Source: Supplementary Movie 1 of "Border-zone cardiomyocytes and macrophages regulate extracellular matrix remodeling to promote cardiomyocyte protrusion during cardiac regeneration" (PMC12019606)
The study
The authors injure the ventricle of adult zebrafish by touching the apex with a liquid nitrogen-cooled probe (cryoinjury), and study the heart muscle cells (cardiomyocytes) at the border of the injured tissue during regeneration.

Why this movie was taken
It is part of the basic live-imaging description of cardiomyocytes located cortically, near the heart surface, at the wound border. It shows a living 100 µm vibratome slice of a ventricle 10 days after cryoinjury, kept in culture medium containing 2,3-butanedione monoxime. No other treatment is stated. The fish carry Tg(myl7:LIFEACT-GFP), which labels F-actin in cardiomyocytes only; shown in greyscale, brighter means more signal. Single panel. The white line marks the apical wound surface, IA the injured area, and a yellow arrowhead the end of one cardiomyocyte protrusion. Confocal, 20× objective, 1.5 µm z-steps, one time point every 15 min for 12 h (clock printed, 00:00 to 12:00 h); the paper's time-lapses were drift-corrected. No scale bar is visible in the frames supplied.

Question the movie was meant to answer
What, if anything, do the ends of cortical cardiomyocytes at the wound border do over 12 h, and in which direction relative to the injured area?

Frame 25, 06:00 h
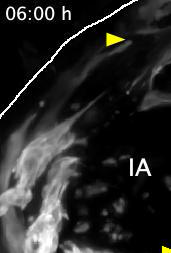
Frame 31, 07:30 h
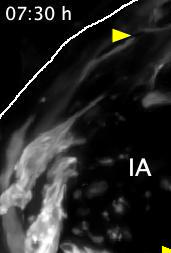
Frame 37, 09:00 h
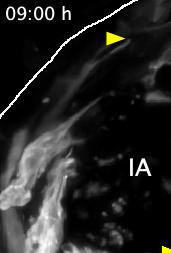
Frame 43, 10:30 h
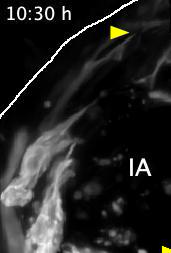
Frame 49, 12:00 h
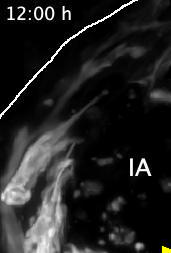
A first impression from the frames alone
A stationary fork point stays put for about five hours while the branches ahead of it turn over. Frames: from about 06:45 to 12:00 the kink in the shaft stays at almost the same place and becomes a thicker, triangular F-actin junction. Ahead of it the tip pauses, advances and retreats, the surface-side strand fades and returns, and the deeper branch takes over. Inference: the junction may be an anchor from which the cell tries successive routes. If so, late events are remodelling ahead of a fixed point rather than translocation of the whole cell. An overlapping second cell could mimic a fork.

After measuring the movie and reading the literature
Fixed fork in a heart-muscle cell's protrusion
In one filmed heart muscle protrusion growing into injured tissue, a fork stays in roughly the same place for about five hours while one branch changes and the arm behind it thickens, but a strand was already lying where the other branch is seen, and nothing shows that the fork is an anchor.

A heart muscle cell at the edge of a healing wound pushes a thin arm along the heart surface. The first reader saw a fork behind its tip that stayed put for about five hours and proposed an anchor from which the cell tries several routes. All of this rests on one protrusion in one slice. The tests that would settle it (depth-resolved data, single-cell labels, adhesion markers, ablation) cannot be run on these flat, single-channel files.

The fork is real. It is present in frames 28-49 and in Movie 2, the same slice at twice the magnification without the covering arrowhead. The bend was already there by frames 26-27, about two hours after the tip passed. Its fitted position scatters by 2-3 px, about 1 um, and shifts back some 3.6 um by the end. The arm there widens from about 8 to 14 px, and its signal rises by half while a trabecula dims by about a tenth.

Two parts of the account weaken. First, the surface-side prong may not be something the tip grew. In Movie 2 a strand lies there before the tip arrives, drifts inward, and a ridge is still there to the end. Its brightness does fluctuate by about a fifth, and it cannot be followed cleanly while the tip passes in frames 18-22, so one front splitting in two remains possible. Only the deeper prong clearly turns over, with a new process at frames 43-44 that the authors track as a separate end. Second, stillness does not single out the fork. A spike's base, a trabecular end and debris were at least as still overall. The shafts in Movies 3 and 4 also hardly moved in the frames viewed.

The reading I favour, only narrowly, is that the tip passed along, or peeled away from, a pre-existing strand, leaving a bend, after which the arm behind thickened. A true branch node in a single cell is nearly as likely: after frame 42 the signal stops rising further back but continues to rise at the node. An adhesion anchor has no direct support; the paper places vinculin at the leading edge of protrusions.

The paper prints stills of this cell to 12:00 h but analyses only the ends. Branch turnover with swellings in the leading process is known in migrating interneurons, and branched protrusions in tumour cells in collagen. What is left as new is a description from one cardiomyocyte protrusion, without a repeat and with its cause untested.

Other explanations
1. True branch point of one cell, with branches competing beyond a stable node (about 38%). For: node brightening continuing late at the node alone, a visible Y in frames 39-47, the strand narrowing as the tip separates, and the new process at frames 43-44 arising from the deep prong. Against: a surface ridge predates the tip and largely persists while the deep prong changes.
2. Matrix adhesion or mechanical anchor at the fork (about 8%). For: position persists and F-actin accumulates. Against: no stiller than controls; the kink drifts back 3.6 um; the paper places vinculin at the leading edge of protrusions at 7 dpci (text). No adhesion marker or recoil test exists for this cell.
3. Imaging artefact for the node itself (about 2%). Movie 2 without the arrowhead shows it and controls dim while it brightens. The arrowhead does explain part of the reported fading of the surface strand.

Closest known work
Nearest: PMC12019606 (source, opened): same cell, ends tracked, exploration by filopodia-like ends suggested; fork and shaft not described. PMC7642122 (opened, passages): migrating interneurons split growth cones, extend and retract side branches, and form cytoplasmic swellings in the leading process; similar in branch turnover with a dilation, different in cell type and far faster. PMC5893312 (opened, passages): tumour cells in 3D collagen make branched mother-daughter protrusions. PMC3911915 (abstract only): outgrowth of one neurite branch with withdrawal of others. PMC8489017 (opened, keyword passages): slice-culture method; no account of protrusion branching found. PMC7274905 (AP-1 and CM protrusion) could not be opened. Left as new: only a description of a persistent fork and thickening shaft in one live cardiomyocyte protrusion.

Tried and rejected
Drift as cause of the still fork: block correlations mostly moved under 1 px, but some blocks are locked by fixed overlays, or drift by 2 px in the lower ring block, so I relied on template tracks (search limited to 8 px, and some tracks reached that limit). Brightest-point tracking jumped along the shaft in frames 24-30. A strict two-peak split-point measure wandered, mostly between 2 and 13 px ahead of the node, and failed in some frames, so the exact vertex is not resolved and this measure does not by itself show a fixed vertex. Loss of broad surface signal at frames 17-19 in Movie 2 could partly come from the overlaid word Start; only the two sections clear of it were used for numbers.

